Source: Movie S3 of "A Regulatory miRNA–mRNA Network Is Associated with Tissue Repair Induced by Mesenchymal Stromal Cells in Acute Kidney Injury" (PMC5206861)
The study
The authors injure mouse kidneys or cultured kidney tubular cells with the nephrotoxic drug cisplatin, add mesenchymal stromal cells (MSCs, from mouse fat) or the microvesicles (MVs) they release, and examine injury, repair and microRNAs.

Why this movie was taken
To follow MVs added to injured cells. Mouse renal tubular epithelial cells (MM55.K line) were grown in a chamber slide (10,000 per well), treated with cisplatin (8 µg/mL) and cultured with MSC-derived MVs pre-labelled with the red fluorescent membrane dye PKH26. Red reports the dye put on the MVs; the cells carry no stated fluorescent label. The grey image appears to be transmitted light (not stated). Single panel, Nikon microscope. The time-lapse assay is described as covering 24 h; the file has 29 frames, but the frame interval and exact times of the first and last frames are not given. No scale bar or clock is visible in the two frames seen.

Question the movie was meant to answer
What happens over time to the labelled MVs in relation to the cisplatin-treated tubular cells, and where is the red signal found?

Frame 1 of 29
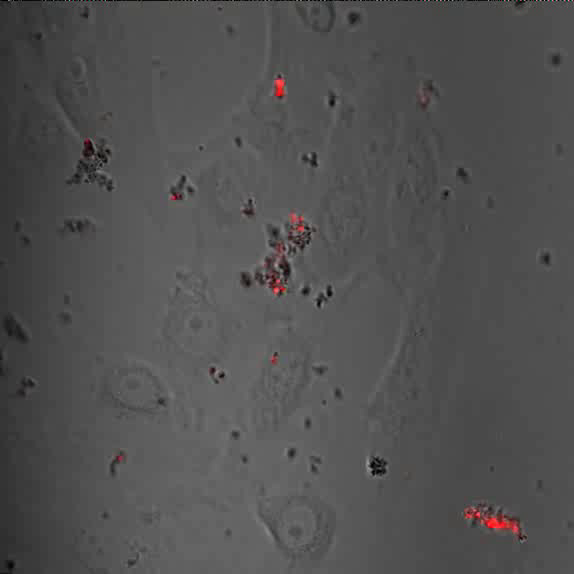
Tubular epithelial cells, which in the kidney line the nephron and recover solutes from the filtrate, are here facing cisplatin alongside vesicles shed by MSCs. In other work, proximal tubular cells import cisplatin through transporters such as OCT2 and accumulate it, which leads to inflammation, injury and cell death [PMC6627318]. MSC vesicles can carry RNA and protein into injured cells, usually after binding the surface and being endocytosed or fusing. The experiment asks whether these vesicles reach the cells, using PKH26, a lipid dye held in the vesicle membrane. The dye tracks membrane, not the RNA cargo, and in other work it also forms non-vesicle particles that cells can take up [PMC12087298].

At this point the tubular cells are flat and attached, touching in a loose central patch with open ground around it. Several show an oval nucleus with a distinct nucleolus, and some have long, thin edges. One, cut off by the field edge, is a smooth oval with a dark rim and may be thicker or partly rounded, but none blebs, so overt death is not evident. PKH26 is concentrated in a few clumps, some over or beside cells and one in an apparently cell-free area, with no dispersed intracellular puncta resolved. Single vesicles are mostly too small to see, so the clumps are probably vesicle aggregates, perhaps with dye aggregates or debris; many dark particles carry little dye. Most vesicle material therefore seems not yet internalised, although this flat view cannot separate vesicles on a cell from those inside it.

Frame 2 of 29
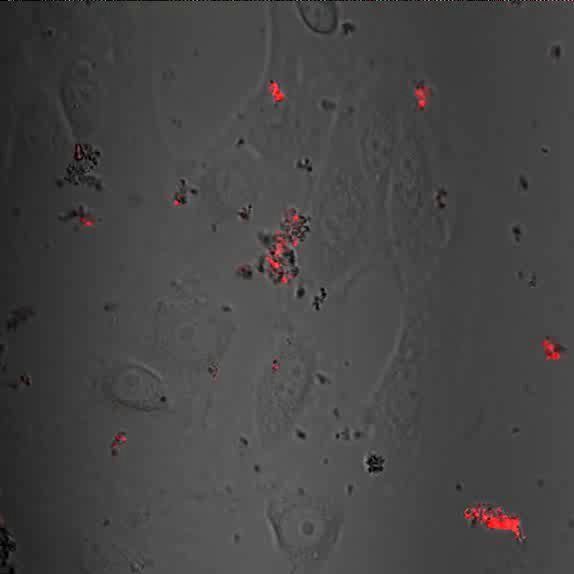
The vesicle material is still mostly gathering and settling around the tubular cells, with no clear sign yet that they are taking it in. The central aggregate and the clump at the edge of the upper cell hold nearly the same places, so they are probably stuck to cells or substrate. Several smaller particles have moved or been replaced, as expected of material still loose in the medium. A strongly PKH26-positive clump has appeared beyond the cells, and a previously dark cluster near the upper cell now carries dye.

PKH26 also looks brighter in existing clumps, including the one in the apparently cell-free area, so uptake cannot explain the gain. More vesicles may be landing on them, but a small focus shift could contribute, since the cell outlines are sharper too.

The tubular cells remain spread, with nuclei and nucleoli intact and no rounding or blebbing. Any cisplatin damage is therefore not yet visible in their shape, and their cytoplasm shows no scattered dye puncta.

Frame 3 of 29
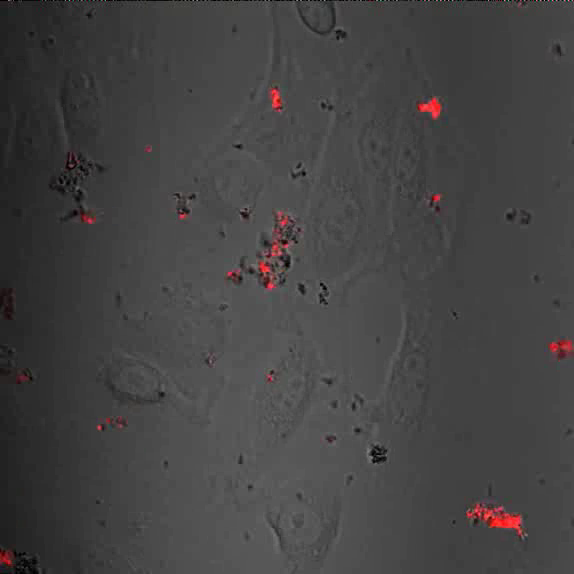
The vesicle material is still outside or on the tubular cells as far as can be resolved, but much of it now behaves as if attached and being tugged. The central aggregate shifts slightly as a unit, largely keeping its arrangement, while the large clump in the apparently cell-free area barely moves. Other clumps move in different directions, so stage drift alone cannot explain it. Cells crawling or adjusting their edges probably carry surface-bound clumps, though medium flow could move loose ones.

The clumps also reorganise: one over the upper right cell region becomes more compact and PKH26-bright, whereas a small one at lower left separates into several pieces. Dye brightens at the central satellite and a small cluster to its right, consistent with vesicles joining, or with clumps turning or changing focus.

The cells remain spread, with subtle shifts in outlines and nuclei but no rounding or blebbing. No dispersed cytoplasmic dye is evident, so uptake remains unproven.

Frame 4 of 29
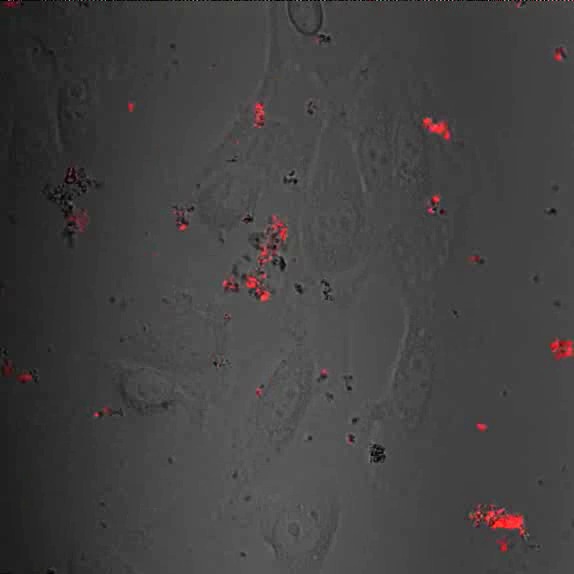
The tubular cells are still motile, and they probably pull on vesicle clumps bound to their surfaces. The clump beside the upper cell's long edge shifts the same way as that edge and the nearby nucleus, while the large clump in the apparently cell-free area stays almost still. This strengthens the case for cell-driven movement over stage drift. The central aggregate loosens and stretches, its lower end separating slightly from the rest, as uneven traction could do.

The compaction noted earlier at the upper right did not last: that clump has spread into a chain, so it was probably rearrangement or turning rather than uptake. Vesicle material also still comes and goes. Several small PKH26-positive particles appear, one next to the large cell-free clump, while the lower-left corner aggregate is gone, having detached or left the field.

Nuclei remain visible and the cells stay spread, without obvious blebbing. Dye remains in clumps, so internalisation is still not shown.

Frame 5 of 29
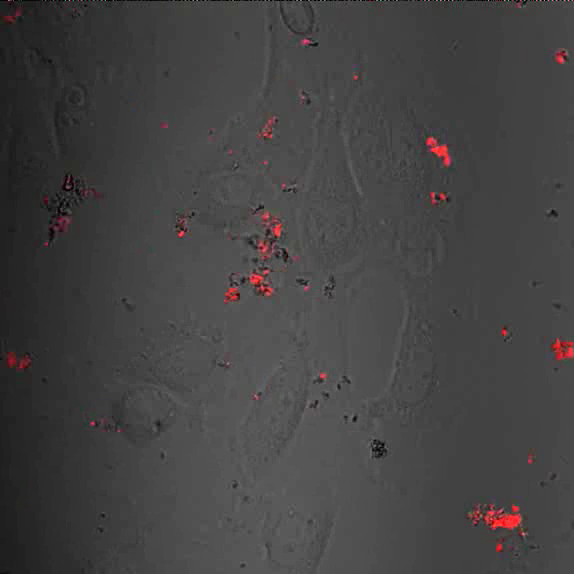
The tubular cells keep remodelling, and vesicle clumps in contact with them are probably moved by that activity rather than drifting together. Over the upper right cell region, two PKH26-positive clumps close on each other, the upper one travelling farther with its chain shape largely kept, while the large cell-free clump stays put. Neither stage drift nor uniform flow would do this; uneven membrane or cortical movement could, though the clumps could also be rolling.

The lower-left cell advances by roughly half a nuclear length and its margin meets a row of PKH26-positive particles that had been lying free in front of it. Here the cell comes to the vesicle material, so crawling is one way contact is made. Its outline looks rounder, but nothing is blebbing.

Elsewhere, the clump at the upper cell's edge shifts and loosens into smaller pieces, and small dye spots now lie nearby, either fragments or new arrivals. The large cell-free clump also has an extra bright particle at its margin, so sticking continues without cells. Several darker clusters now show dye, which could be vesicle binding or turning. The small spots cannot be placed inside cells, so uptake remains unproven.

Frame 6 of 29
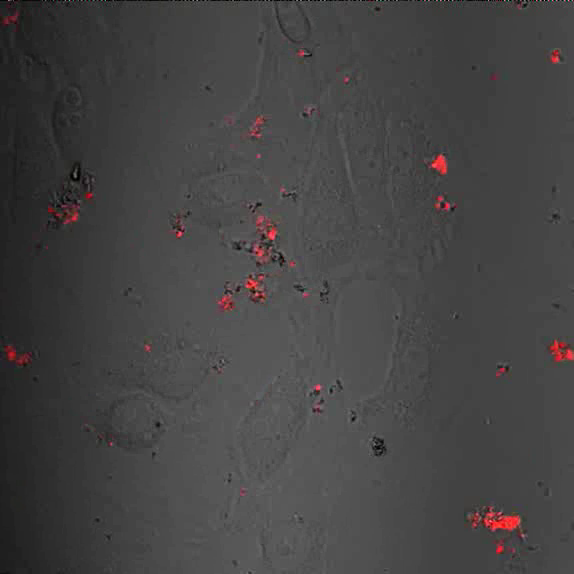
The tubular cells are still shifting, and vesicle clumps on or beside them are being rearranged rather than visibly absorbed. Over the upper right cell region, the PKH26-positive chain folds back into a compact mass and moves closer to its lower neighbour. Having compacted, spread and compacted again, it is probably being turned or gathered by the cell surface; one-way uptake would not reverse like this. The clump beside the upper left cell also draws in its trailing end and shows more dye, through gathering, new binding or a small focus change.

The central aggregate shifts slightly while keeping its arrangement, and the large cell-free clump remains anchored, which still favours local movement over stage drift.

The lower-left cell now overlaps the row of PKH26-positive particles it had just met, and they lie along its advancing margin with less dye showing. Its edge may have crept over or under them, or bound them; this is contact, not proof of uptake. It shows an oval nucleus within spread cytoplasm, so its rounder shape was not the start of detachment. A new dye spot lies over the neighbouring cell behind it, again at unknown depth. Neither cell death nor uptake is evident.

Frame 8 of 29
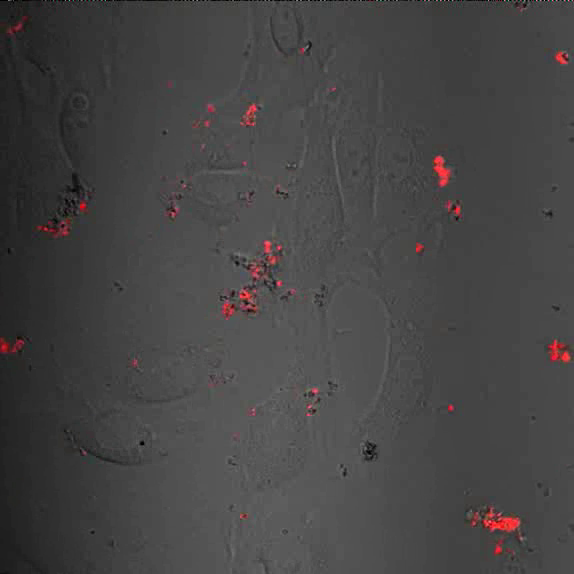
The tubular cells keep reshaping, and the vesicle clumps touching them are pulled together in some places and apart in others. The two halves of the central PKH26-positive aggregate steadily close their gap until they nearly form one mass, probably gathered by the cell surface beneath, although clumps can also stick to each other. Beside the upper left cell, the dye-rich part is drawn out away from its darker body. The upper right clump unfolds into a chain again and holds that form, a further reversal that points to surface handling rather than uptake. The large cell-free clump hardly changes.

Small dye spots near the upper central cell shift the same way as its edge and spread out, so they are probably attached to it, but whether outside or inside cannot be told. The lower-left cell keeps advancing and widens, and a dark crescent forms along its forward margin, probably a thick or steep leading edge. One PKH26-positive spot stays at that margin as the cell moves, so some of the material it met is probably attached. It is not blebbing, so neither death nor internalisation is shown.

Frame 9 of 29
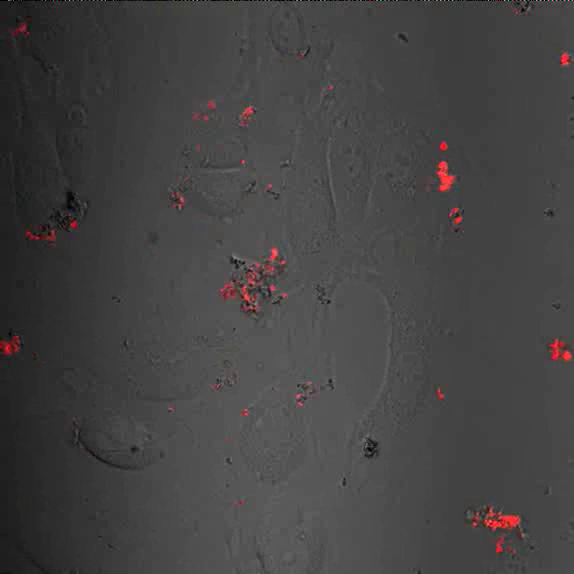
The tubular cells continue to gather some surface-associated vesicle material while drawing other pieces apart. The two halves of the central PKH26-positive aggregate have now joined, the lower part moving up into the rest, which completes the closing seen earlier. Traction from the cell beneath probably helps, with clump-to-clump adhesion holding them together. The dye in this mass looks more patchy, but turning or focus could explain that, so it is not evidence of vesicles being absorbed; the cell-free clump loses about a tenth of its signal over the same step.

Beside the upper left cell, the dye-rich end moves further outward. The upper right chain keeps its form, but a separate PKH26-positive particle now sits just above it, while an isolated spot below has gone; this could be one particle moving or a loss and a new arrival. The cell-free clump remains fixed.

The lower-left cell keeps its dark crescent, and its outline is more sharply oval. The crescent lies on the side toward which the cell has been moving, which fits a thick leading margin better than an edge lifting off, and without blebbing or detachment it does not suggest cisplatin-induced death. The dye spot at that margin is no longer visible, through loss, turning or depth. Uptake is still unresolved.

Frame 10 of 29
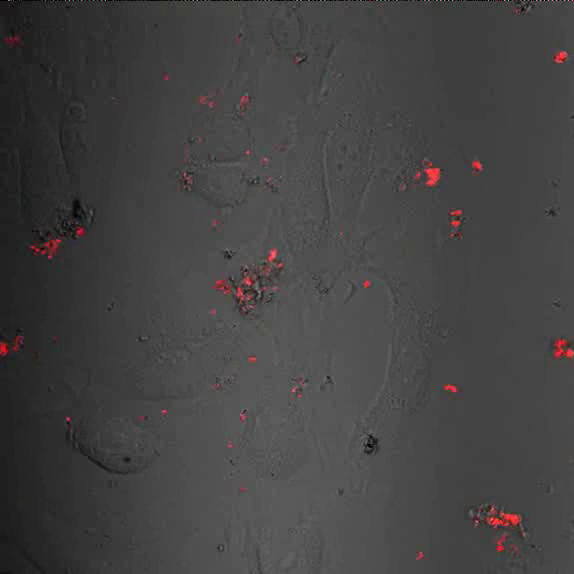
Small vesicle pieces become more evident on and around the tubular cells, although the visible dye as a whole is falling. Scattered PKH26-positive spots have appeared around the upper central cell, below the central aggregate, beside the arched cell edge and near the lower-left cell, one at the tip of its dark crescent. They could be fragments shed from clumps, new arrivals or the first dye-loaded endosomes. Total PKH26 drops by about a tenth, however, and the cell-free clump loses about a quarter of its signal, so this is not a general increase in vesicle delivery. A focus change that favours small spots near the cell layer could contribute, and none can be placed inside a cell.

The upper right chain collapses again into a compact mass, with a PKH26-positive particle now off to one side, while the clump below it stretches into a column. The central aggregate stays joined but loses a dark, dye-poor piece from its upper margin, so gathering and shedding go on together. The cell-free clump stays anchored.

A short curved edge newly appears inside the arch, perhaps a membrane fold or small protrusion. The lower-left cell keeps its crescent without blebbing, so death remains unproven.

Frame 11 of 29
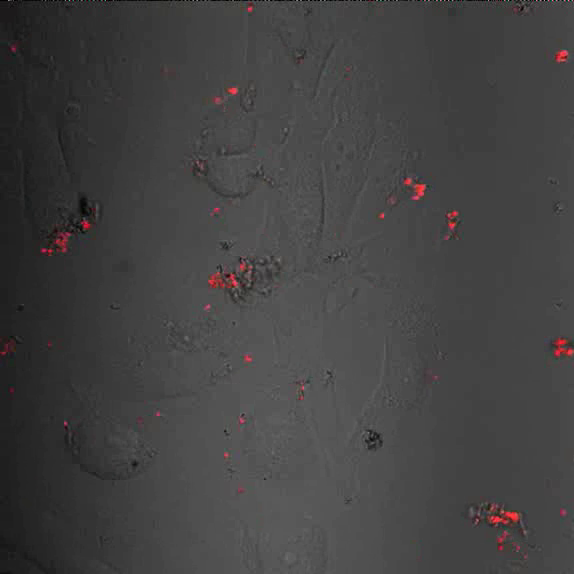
PKH26 now fades across the whole field, while some small vesicle pieces keep their places on or near the tubular cells. Total dye signal drops by about a quarter, and the cell-free clump loses nearly as large a share as the central aggregate, so bleaching or focus must account for much of this; uptake by cells cannot dim a clump they do not touch.

Against that background, a string of small PKH26-positive spots below the central aggregate, and the spots near the lower-left cell, hold nearly the same places, so they are probably attached to cells or substrate, or already in endosomes. The spot at the crescent's tip stays with that cell. Most of those around the upper central cell and the one beneath the arch are gone, which argues against stable uptake there.

The central aggregate persists, but its right half is now dark and dye-poor while PKH26 lies mainly on the left, probably through rolling or a change of focus, because the particles themselves remain. The upper right clump shifts toward the cells and trails pieces in that direction, perhaps drawn by the surface. The cell-free clump gains or sheds a few spots but stays anchored.

The arched edge shifts and flattens. The lower-left cell's crescent looks weaker but is still there, and the cell keeps inching forward without blebbing.

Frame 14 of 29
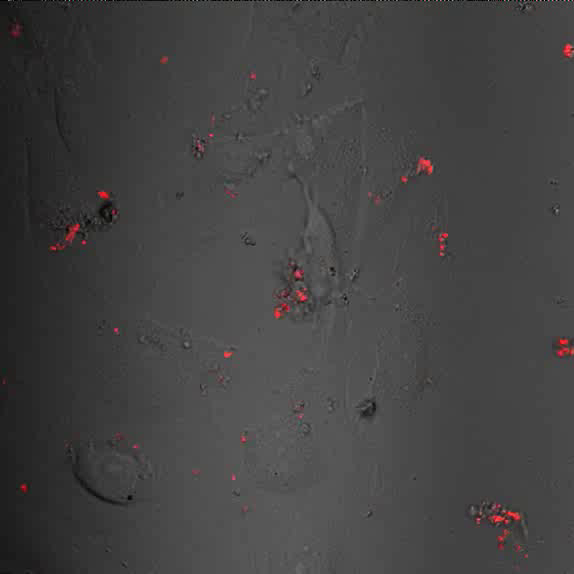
A central tubular cell has narrowed sharply and is taking the vesicle aggregate beside it along, the clearest cell-driven transport so far. Its broad, flat body first gains distinct borders, then draws into a teardrop with a thin tail and its wider end beside the aggregate. Actomyosin contraction with release of adhesions probably drives this, as in a migrating cell pulling in its rear; early cisplatin injury could also cause retraction, but no blebbing is seen.

The aggregate turns from lying across to lying along the cell and shifts toward it, while the cell-free clump stays put. PKH26 remains in coarse clumps along the cell's flank rather than dispersed within it, so this shows attachment or close contact, not uptake. A dye spot over the cell midway does not persist.

The neighbouring arched edge disappears as a straighter, taut-looking border forms, suggesting tension across adjoining cells. The lower-left cell advances further with its dark crescent in front, more strongly marked than before, while its body becomes more compact. That is the look of a crawling cell with a thick front rather than of one detaching.

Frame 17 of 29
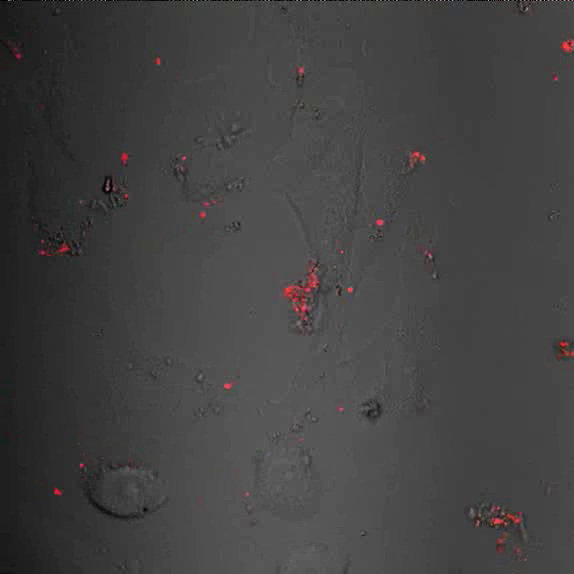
The central tubular cell has relaxed and flattened again, so its contraction was reversible, which fits a motility cycle better than early cisplatin death. Its teardrop body and tail quickly lose definition, and a thin edge later re-forms, running away from the aggregate, probably as adhesions and protrusions are rebuilt. The taut border above also disappears, consistent with released tension.

The vesicle aggregate stays against the cell throughout, becoming more compact, and its visible PKH26 rises by more than half while the cell-free clump loses about a third. Turning or compaction could expose more dye, and a local change of height is possible, but a field-wide brightening is excluded; the coarse particles persist, so absorption is not shown. Beside the upper left cell, the dye-rich end stays nearly in place while the dark body at the other end moves away, leaving particles strung between them.

A small PKH26-positive spot near the upper right clump moves toward the central cell, and another appears beside it. These could be surface-bound pieces or endosomes, but their depth is unknown. The lower-left cell shifts together with a dark particle on its persistent crescent, suggesting attachment, and neither it nor its neighbour is clearly blebbing. The cell-free clump stays anchored.

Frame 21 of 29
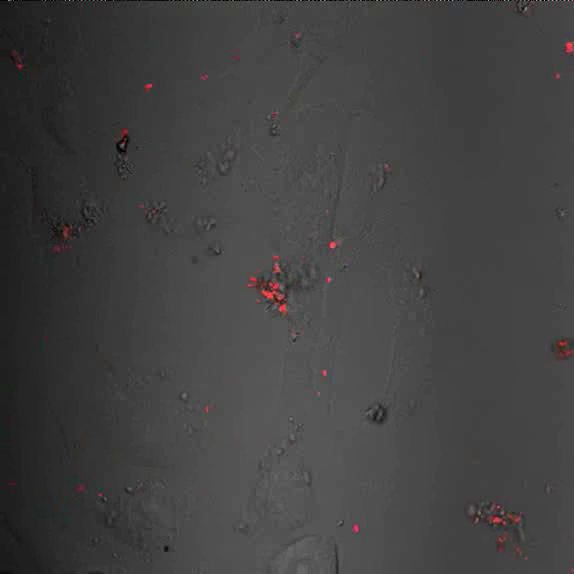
The tubular cells are migrating, rounding and respreading in turn, and they carry attached vesicle material with them. The upper central cell briefly rounds beside its dark clumps, then its outline is lost. The lower-left cell rounds at about the same time, deepening its crescent, then flattens broadly and the crescent vanishes while the cell keeps advancing. Its lower central neighbour next draws into a sharply outlined polygon before softening again. Retraction followed by renewed adhesion explains these reversals better than cisplatin-induced death, although a focus shift could soften the outlines; none clearly blebs. The lower-left cell's dark marginal particle ends up farther out, perhaps carried by the spreading edge.

The central cell's long border shifts toward the aggregate's side while the cell-free clump stays fixed. The aggregate shifts the same way and folds into a compact triangle, its PKH26-rich part on one flank and a blurred, dye-poor part over the cell. A separate PKH26-positive spot travels steadily to that border, leaving its dark companion. Surface transport or endosome movement is possible, but its depth is unknown.

The clump by the upper left cell breaks in two: its dark end pulls away, meets a dye spot ahead of it and separates from the rest. The upper right clump loses dye while its dark body remains. The cell-free clump dims by about a quarter too, so bleaching or defocus may contribute, and fading is not evidence of uptake.

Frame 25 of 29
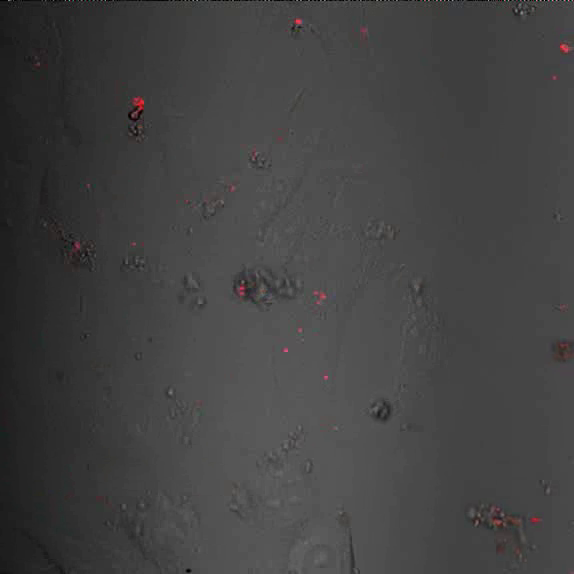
The central tubular cell is reorganising its edge again. Its long border fades, and oblique edges appear nearer the vesicle aggregate, consistent with adhesion turnover and reorientation. The aggregate shifts slightly the same way.

Visible PKH26 drops abruptly across the whole field, then partly returns. The aggregate keeps only a small PKH26-positive patch while its dark body remains and becomes more compact. The cell-free clump dims at the same step, to less than half, and recovers slightly, so a shared optical cause such as defocus, on top of bleaching, explains much of the loss. The aggregate loses proportionally more, so turning or shedding of dye-rich pieces may add to it; nothing requires uptake.

Several small PKH26-positive spots now lie beside and below the aggregate, over or near the central cell. Some sit farther along the same side of the cell as spots seen before the dim phase, so they may be those spots moving with it rather than new ones. Surface-bound pieces or endosomes are both possible; they are candidates for uptake, not proof.

The detached clump by the upper left cell travels upward as a unit, and dye at its tip fades and then returns brighter, so its signal loss was reversible. The lower-left cell stays spread and moves on slightly, and no cell clearly blebs.

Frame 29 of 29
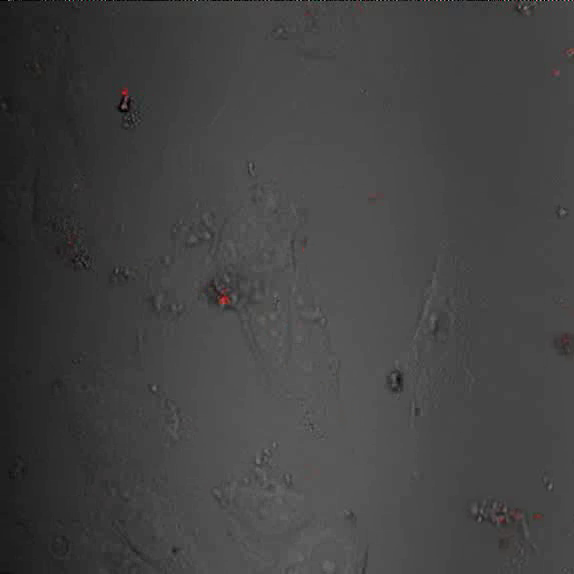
The central tubular cell draws its body in around the vesicle aggregate and elongates away from it as a granular sheet with long borders, vacating the ground it had occupied above. The cell on its right narrows to a spindle, and a wide cell-free gap now lies between the upper parts of the two. Loss of contact with repolarisation and migration probably explains this; sublethal stress could also make cells retract and look granular. The dark, dye-poor clump at the right cell's flank travels along it, again suggesting surface attachment.

The central aggregate briefly regains PKH26 as it shifts sideways, then dims below its starting level, keeping only a small focus. Such a rise and fall fits turning or refocusing better than loss of vesicles. The small spots below it, which I called uptake candidates, change position, thin out and vanish, so they do not establish lasting uptake. Clumps near the upper central cell also lose dye while their bodies remain. The cell-free clump loses about two thirds of its remaining signal, so bleaching or focus contributes.

No cell clearly blebs or detaches. By the end, resolvable PKH26 is mainly in coarse clumps on or beside cells, with some in the cell-free area. This movie supports association and probable cell-driven transport, but neither internalisation nor repair is demonstrated.

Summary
Tubular cells exposed to cisplatin stayed attached and motile while meeting, gathering and carrying clumps of PKH26-labelled MSC vesicles. Frame interval is unknown, so times are frame numbers within an assay described as 24 h. In frame 1, the cells were flat and dye was confined to a few clumps. PKH26 became brighter and more widespread up to about frames 5–8, including in a cell-free area, consistent with vesicles settling and aggregating, perhaps helped by focus. From frames 4 to 8, the lower-left cell crawled onto a row of vesicle particles; it advanced about two cell widths by frame 25. The central aggregate was drawn together by frame 9. Small dye spots were common from frame 5, but many did not last. Visible dye fell from frames 9–10 onward, with a sharp field-wide dip at frames 22–23 and little left by frame 29. Around frame 14, a central cell narrowed and the aggregate shifted toward it; by frame 17 the cell had flattened again, probably through a cycle of actomyosin contraction and readhesion. Three other cells drew in and flattened around frames 18–21. By frame 29 the central cell had withdrawn from the ground above the aggregate and a gap separated it from its neighbour. No clear blebbing was seen.

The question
The movie answers this partly. Labelled vesicle material accumulates as coarse clumps on or beside the tubular cells, partly because cells crawl into it (frames 4–8), and some clumps move with cell edges (frames 9–17, 21 and 29). It also sticks where no cell is apparent (frames 1–29), so binding is not exclusive to cells. Small spots near or over cells (frames 5–10, 17 and 21–27) could include endosomes, but their depth is unresolved and many vanish. By frame 29, little dye remains visible, mostly in clumps. The movie therefore supports association and probable cell-driven transport, but not internalisation. It cannot show cargo delivery or repair, and without comparison wells it cannot show that cisplatin injury affects association.

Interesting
First, clumps move with individual cells while the cell-free clump stays anchored. Crawling contact, then surface adhesion coupled to actin flow, could gather vesicles before uptake. I am moderately confident that cells drive the movement. Blebbistatin or integrin blockade, with actin imaging, would test this.

Second, the cell-free clump loses about 95% of its PKH26 signal between frames 4 and 29 while its dark body remains, so fading near cells should not be read as vesicle consumption. Bleaching, defocus or dye loss probably contributes. I am confident about the dimming but not its cause. PKH26 can also form non-vesicle particles that cells take up [PMC12087298]. Cell-free wells, dye-only controls and varied light exposure, imaged in z-stacks, would separate these.

Third, cells contract and respread without clear blebbing, and the central cell looks granular and retracted at the end. This could mean ordinary motility, sublethal stress, vesicle protection, or enlarged lysosomes or vacuoles. My confidence is low, since focus changes too. Wells with and without cisplatin or MVs, using caspase and lysosome reporters, would test it.

